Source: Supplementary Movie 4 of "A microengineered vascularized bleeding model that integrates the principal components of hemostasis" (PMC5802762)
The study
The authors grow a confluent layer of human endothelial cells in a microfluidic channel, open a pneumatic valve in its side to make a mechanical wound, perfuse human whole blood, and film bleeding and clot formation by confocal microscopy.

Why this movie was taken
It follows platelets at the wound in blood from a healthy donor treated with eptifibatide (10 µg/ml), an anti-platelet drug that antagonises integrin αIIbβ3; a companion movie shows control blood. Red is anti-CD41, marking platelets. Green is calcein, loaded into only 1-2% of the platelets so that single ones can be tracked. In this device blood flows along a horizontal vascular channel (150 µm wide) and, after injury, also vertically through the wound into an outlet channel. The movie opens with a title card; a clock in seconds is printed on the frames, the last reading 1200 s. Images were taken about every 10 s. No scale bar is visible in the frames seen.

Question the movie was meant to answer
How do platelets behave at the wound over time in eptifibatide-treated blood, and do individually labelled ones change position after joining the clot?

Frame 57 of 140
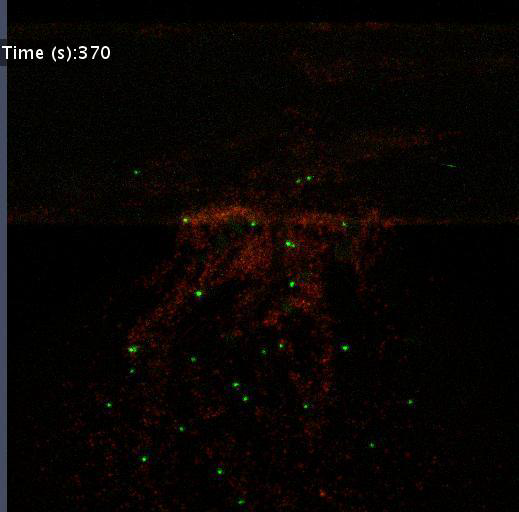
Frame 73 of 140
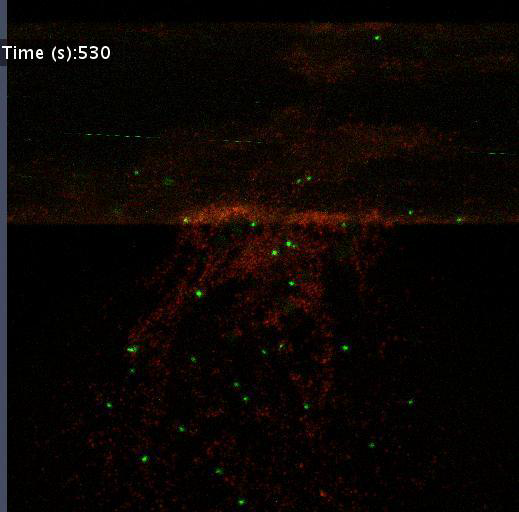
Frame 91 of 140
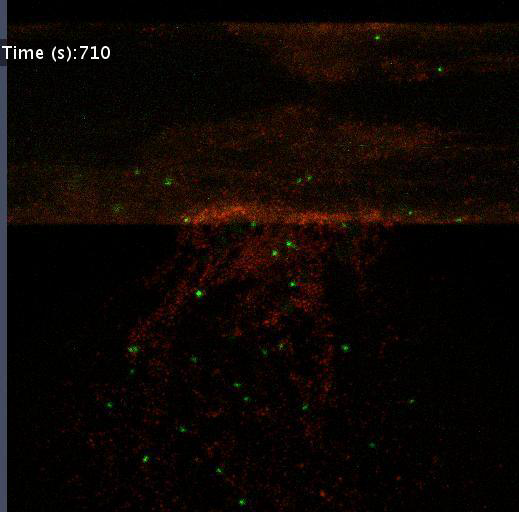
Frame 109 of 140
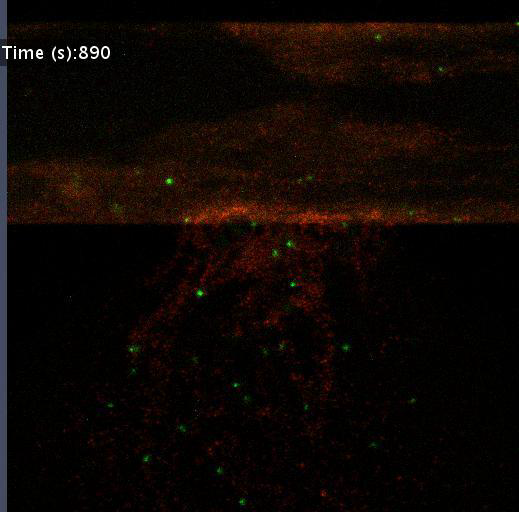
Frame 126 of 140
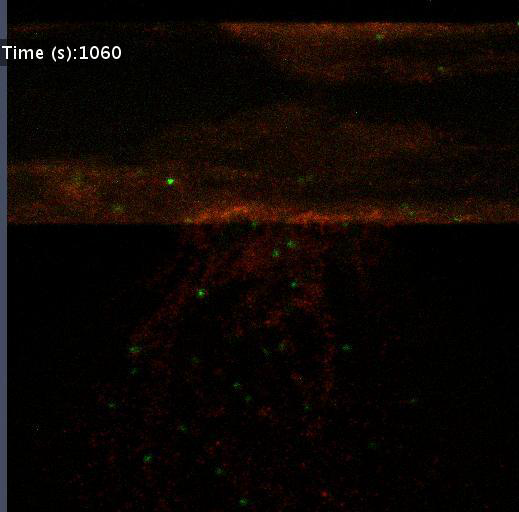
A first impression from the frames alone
CD41 spreads from both vessel walls opposite each other and stops at fixed, sharp borders, leaving a narrow clear lane over the wound. Seen: a faint CD41 patch on the wall facing the wound is visible from about 280-320 s, at nearly the same position along the vessel as the peak of the haze over the opening. The patch then extends along the wall and has an oblique border by about 640 s. This border and the dome outline hardly move through 1200 s. The clear lane is wide to one side of the wound and narrows to a small part of the vessel width over it. Established: aggregation through αIIbβ3 should be weakened by the drug, and endothelium opposite the wound should be intact. Inference: leak through the wound may slow or divert flow so that platelets settle in matching zones. Alternatives are an endothelial defect made when the valve opened, or the edge of a cell sheet on the floor or roof. If the deposit has height, it would narrow the vessel, which fits the scarcity of streaks after 850 s but is not shown.

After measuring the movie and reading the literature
Platelet signal fills sharp-edged patches across the vessel
In one movie of drug-treated blood, platelet signal slowly fills sharp-edged patches on both sides of an artificial vessel at its wound; stained images in the same paper suggest, but do not prove here, that the patches are gaps in the cell lining.

What could not be tested comes first. This movie has no endothelial stain and no depth, so the cause of its borders is inferred from other experiments in the paper.

In this single movie, CD41 signal builds up across the vessel from the wound as well as over it, leaving a darker lane. Late red is 49 in the patch, 29 in the dome and 12 in the lane; the lane itself rises from 2.7, so it is not fully clear. The tip of the far patch holds its place from about 350 s, its upstream slope from about 670 s and the dome outline only from about 750-830 s. Edges are steep at three of four columns profiled.

The patch did not spread from the far wall. Its lumen-side tip reached half its final level at 420 s, the middle at 500 s and the wall at 590 s, or 720 s upstream; at the lowest thresholds middle and wall do not separate in that order. Over the wound, filling was broadly outward.

The likeliest explanation is platelets coating exposed matrix in endothelial gaps. Supplementary Fig. 3 shows that arrangement with the cells stained, in another cell type at higher shear, and Fig. 2e shows drug-treated platelets in a gap at the wound. The paper says platelets stick to cell-free collagen channels and that the drug does not change the number on collagen. In Movie 9, far-wall platelets coincide with weak stain (4.5 against 29.1).

Other results weaken it. Movie 9 pixels that later held platelets were nearly as stained as their neighbours at 200-280 s, and the relation fails beside the wound. Movie 1 far-wall fibrin(ogen) lies over stained cells, and a bare patch in Movie 8 stays weakly coloured. So one of three stained movies supports a far-wall gap by measurement. The smooth upstream sheet, with a nucleus-like spot and a higher green/red ratio, may be dying cells taking up label. Damage by the valve membrane, drawn under the vessel to about the far wall, is plausible but unseen. A flow-made zone is not excluded.

Far-wall deposits of some kind occur in five of five other movies, clear platelets in three of five, controls included. The other eptifibatide recording lacks a matching patch. Control Movie 3 filled in the opposite order. The paper shows this kind of deposit without discussing the far wall. It is ordinary biology of exposed matrix at most, and a caution for whole-field platelet-area measures.

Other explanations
1. Label taken up by dying endothelial cells (about 20%; about 40% for the upstream sheet alone). For: smooth texture, accompanying green, rounded nucleus-like bright spot in the late upstream sheet with green/red 0.40 against 0.29 at the rim; the paper reports wound-side endothelial cells exposing phosphatidylserine and losing membrane stain. Against: discrete spots in the tip and sheet; patch and dome green/red 0.31 and 0.29, like the wound rim 0.29, though bleed-through could give that.
2. Zones set by flow and leak (about 12%), the first reader's idea. For: facing positions; dome borders settle only by 750-830 s. Against: no flow was measured; the paper puts the highest shear gradient at the wound entrance and a 2.7% change in pressure drop; cell-like sharp edges are not expected (inference). Flow may set filling rate within a gap.
3. Out-of-focus blood, gain or bleaching (about 4%). Against: signal outside the channel stays at 0.2-0.3 and the upstream lane at about 3-8 while the patch rises from 2.1 to 49. For: the lane over the wound does rise.
4. A thick deposit narrowing the vessel (about 4%): not testable without z.

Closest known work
PMC5802762 (source, opened) is the nearest: Supplementary Fig. 3 shows sharp-edged platelet carpets in endothelial gaps across the same device, in different cells and shear and without a stated drug. What is left as new is small: the same look in one eptifibatide movie, and the tip-to-wall filling order, which control Movie 3 does not share.
PMC9412763 (keyword passages only): similar endothelialized device with the same coating; no passage on the far wall returned.
PMC13671985, PMC8622445, PMC11025363 (abstract openings only): a similar bleeding device; platelet adhesion to exposed matrix; platelets and laser-damaged endothelium. None, in the part seen, reports facing patches. Three searches found no closer paper, which is weak evidence of absence.

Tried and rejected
'Spread from the walls' on the far side. Gradient edges at x 250 and 270 on the far patch lock onto the bright wall band, not the oblique border, and are withdrawn; gradient edges at x 200, 250 and 80 on the wound side jump by 10-25 px. A check half-maximum edges are used instead, with their early and x 330 jumps disclosed. Blue minus mean(red, green) in Movie 9 at late times is confounded by red; replaced by blue minus green. Whole-lumen transient-pixel count is inflated by haze; lane-only streak count depends on brightness. Not run, no calls left: stain test in Movies 1 and 8, edge tracking perpendicular to the oblique border, block-wise uncertainty of filling times. Movie 3: wall 260 s, outward part 350 s, opposite to Movie 4.

